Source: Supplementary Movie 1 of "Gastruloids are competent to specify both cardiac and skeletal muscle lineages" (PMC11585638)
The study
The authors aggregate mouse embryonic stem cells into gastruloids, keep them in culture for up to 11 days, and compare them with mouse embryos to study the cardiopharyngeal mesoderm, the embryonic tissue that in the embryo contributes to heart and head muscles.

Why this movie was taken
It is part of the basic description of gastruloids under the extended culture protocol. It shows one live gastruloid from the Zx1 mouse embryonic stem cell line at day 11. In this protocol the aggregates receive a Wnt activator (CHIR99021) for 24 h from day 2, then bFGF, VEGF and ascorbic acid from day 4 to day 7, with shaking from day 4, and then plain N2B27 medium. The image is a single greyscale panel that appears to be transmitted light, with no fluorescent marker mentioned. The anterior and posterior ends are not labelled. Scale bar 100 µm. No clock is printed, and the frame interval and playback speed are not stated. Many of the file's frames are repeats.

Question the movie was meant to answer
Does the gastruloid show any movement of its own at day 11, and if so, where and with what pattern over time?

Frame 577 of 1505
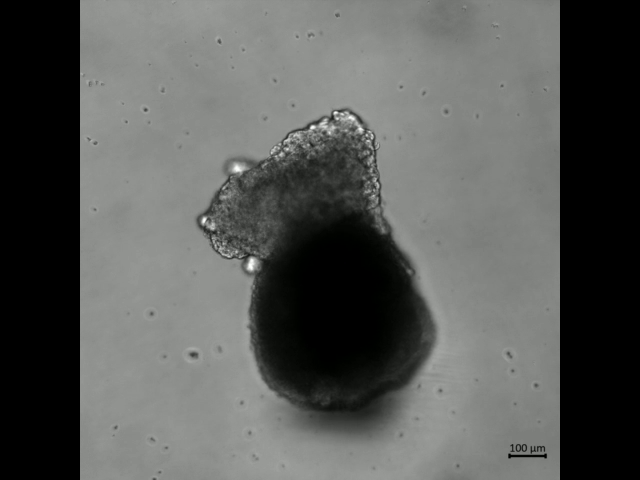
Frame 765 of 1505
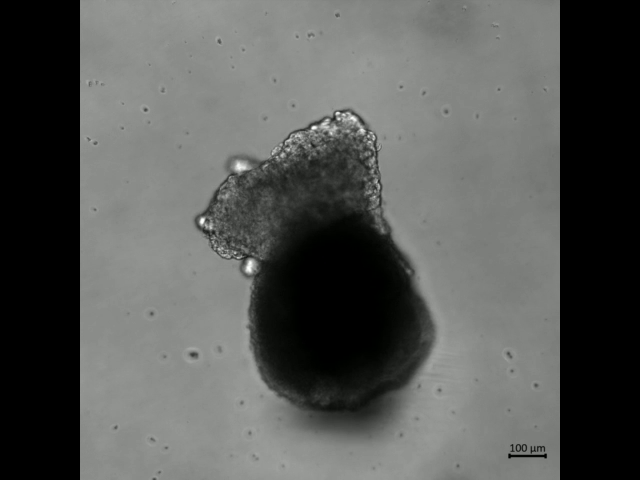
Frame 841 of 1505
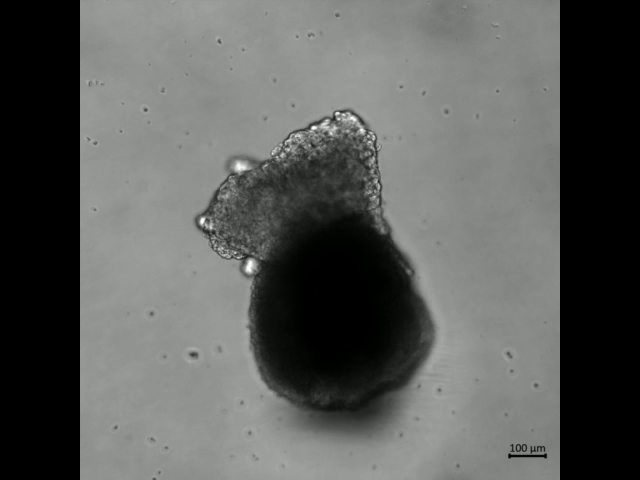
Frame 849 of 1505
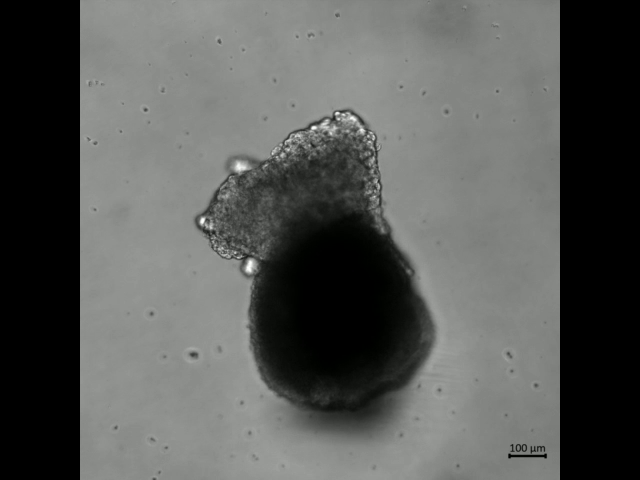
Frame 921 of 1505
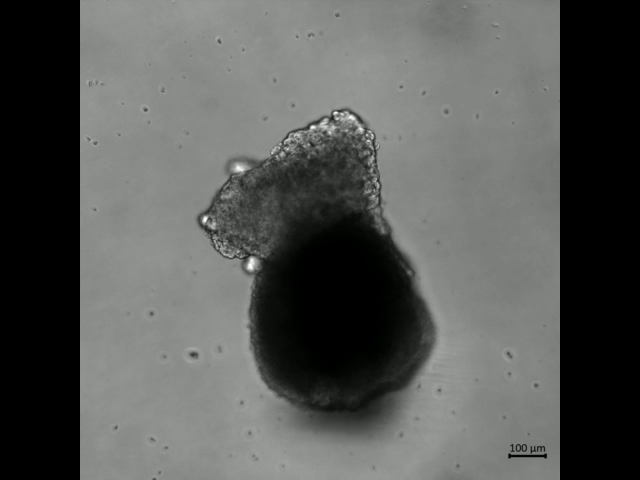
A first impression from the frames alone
Extra pulls follow a preceding pull at a short, similar delay. Seen in frames: when the lobe moves out of turn, the second event often follows the first by about 12-24 file frames. Examples are the re-pull at 490-496 after 478, 601 after 577, the small rim displacement at 877 after 859, the full pull at 1261 after the weak one at 1243, and 1315 after 1297. The double event at 262-283 is similar. An exception is 1297, 36 frames after 1261. Established knowledge: in heart muscle, a similar coupling delay suggests that the extra beat is triggered by the preceding one (re-entry, an echo through slowly conducting tissue, or an afterdepolarisation). Independent skeletal-type twitches would not be expected to keep a common delay. Inference: the gastruloid may contain a slow return pathway or immature calcium handling. Images change only about every 6 frames, so the delays are coarse and the sample is small.

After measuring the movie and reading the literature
Extra beats move opposite to regular beats
In one film of a beating mini-embryo model, a few out-of-turn contractions begin with the tissue moving the opposite way from regular beats, but they are too few and too coarsely filmed to show that each is triggered by the beat before it.

What the claim needs and does not have comes first. A common short delay between a pull and the extra after it was not established. My earlier test was biased, because gaps that contain an extra are longer. Placed within one ordinary cycle, the six extras give p=0.015 to 0.15, and 0.064 to 0.26 when the odd pull at 376 is included; the four that start from rest give 0.11 to 0.44. One image per 6 file frames leaves a fixed delay neither shown nor excluded: it fits most definitions if onsets may be one image off, and fails for delays counted from the first strong image. Electrical activity, frame rate and playback direction could not be tested.

The extra pulls themselves are real. The lobe beats about every 54-60 file frames against a still background. Six pulls fall out of turn: 208, 280, 490-496, 601-607, 877 and 1291-1303; 280 may be recoil. Three of the reader's five examples are among them. The pulls at 1261 and 1315 are regular beats on time.

What I keep is the direction of movement. At the first image the left tip moves inward in 18 of 18 ordinary pulls and the opposite way in 4 of 4 extras that start from rest (Fisher p=0.0006 with 376 counted against). Of four strong steps that turn against the ordinary order, three lie in extras; the fourth is a small turn in an ordinary pull. Supplementary Movie 2 has 28 ordinary steps and 2 reversed ones, both in a single rapid run, so the repeat is one episode.

The cause is inferred. A second starting place on the far side (42%) explains the opposite start and the pull at 376, which follows no other closely. An echo of the previous wave (33%) explains the reversal without rest at 484-490 and the longer gaps after extras (p=0.006, post hoc). Against the echo, 2 of 6 extras leave the rhythm undisturbed, one of them large, and a 90-frame gap occurs without any extra. A skeletal-type twitch is less likely but not excluded. The first reader's inference from delay therefore cannot be decided here.

The paper reports beating only; Figs 1, 4 and 5 and Supplementary Fig. 1 show no movement over time. Fig. 4h shows separate Myl2 and Myl7 patches, which fits more than one cardiac territory. Changing start sites and re-entry are known in heart cell monolayers (PMC4452796). What remains new is one gastruloid, seen as movement. A fast calcium recording would decide.

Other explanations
1. Echo or re-entry (about 33%). For: reversed order, 484-490 without rest, the back-and-forth run in movie 2 (1 episode), longer gaps after 4 of 6 extras. Against: 376 follows no pull closely; delay clustering weak once tested properly; 2 of 6 extras do not disturb the rhythm, one of them large.
2. Afterdepolarisation (about 8%). For: early. Against: should start at the usual site; 4 of 4 do not.
3. Skeletal-type twitch (about 7%). For: MyoG+ cells exist at day 11 (Fig. 5i); small 208 and 877. Against: the large extras move the whole lobe. 1291-1303 leaves the rhythm undisturbed, which fits an independent twitch, so this is not excluded.
4. Recoil, sampling or encoding (about 10%). Likely for 274, 1147 and 1327, possible for 280. With 1-4 images per pull, order is coarse. Against as a full account: 18/18 and 4/4.
5. Reversed playback (not excluded). Movie 1 rises slowly and returns to rest within one image; movie 2 does not. The extra would then come before the beat, and 'delay after' would lose its meaning. Opposite order between the two kinds of pull would remain.

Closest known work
PMC4452796 (opened at keyword passages), nearest: neonatal rat heart cell monolayers in which several initiation sites take turns, and some cultures show re-entry. Same: changing start site in immature cultured heart tissue. Left as new: only that a similar change, seen as movement, occurs in one 3D mouse gastruloid, with one episode in another.
PMC5059139 (opened at passages): early mouse heart with separate beating foci and waves that change direction with stage; embryoid bodies. No extra beats in those passages.
PMC12666964 (opened at passages): clinical criterion for an independent focus (variable coupling, constant own interval).
PMC8709242 (opened by keyword): review; nothing on extra beats found.
PMC4637158 (abstract only): simulated ectopic beats from re-entry.

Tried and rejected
My first clustering test (p=0.002-0.017; 0.035 with 376): withdrawn as biased by lengthened gaps. My claim that large extras reset the beat and small ones do not: withdrawn; 1291-1303 is large without delay and 208 is small with a long gap. Raw-intensity SVD (brightness bands). First flow run failed and was repeated. Divergence maps to place a start site: too noisy at the rim. Movie 2 pc2 as a second site: probably flicker. 1261 and 1315 as extras: on time. Delays in seconds: frame rate unknown.

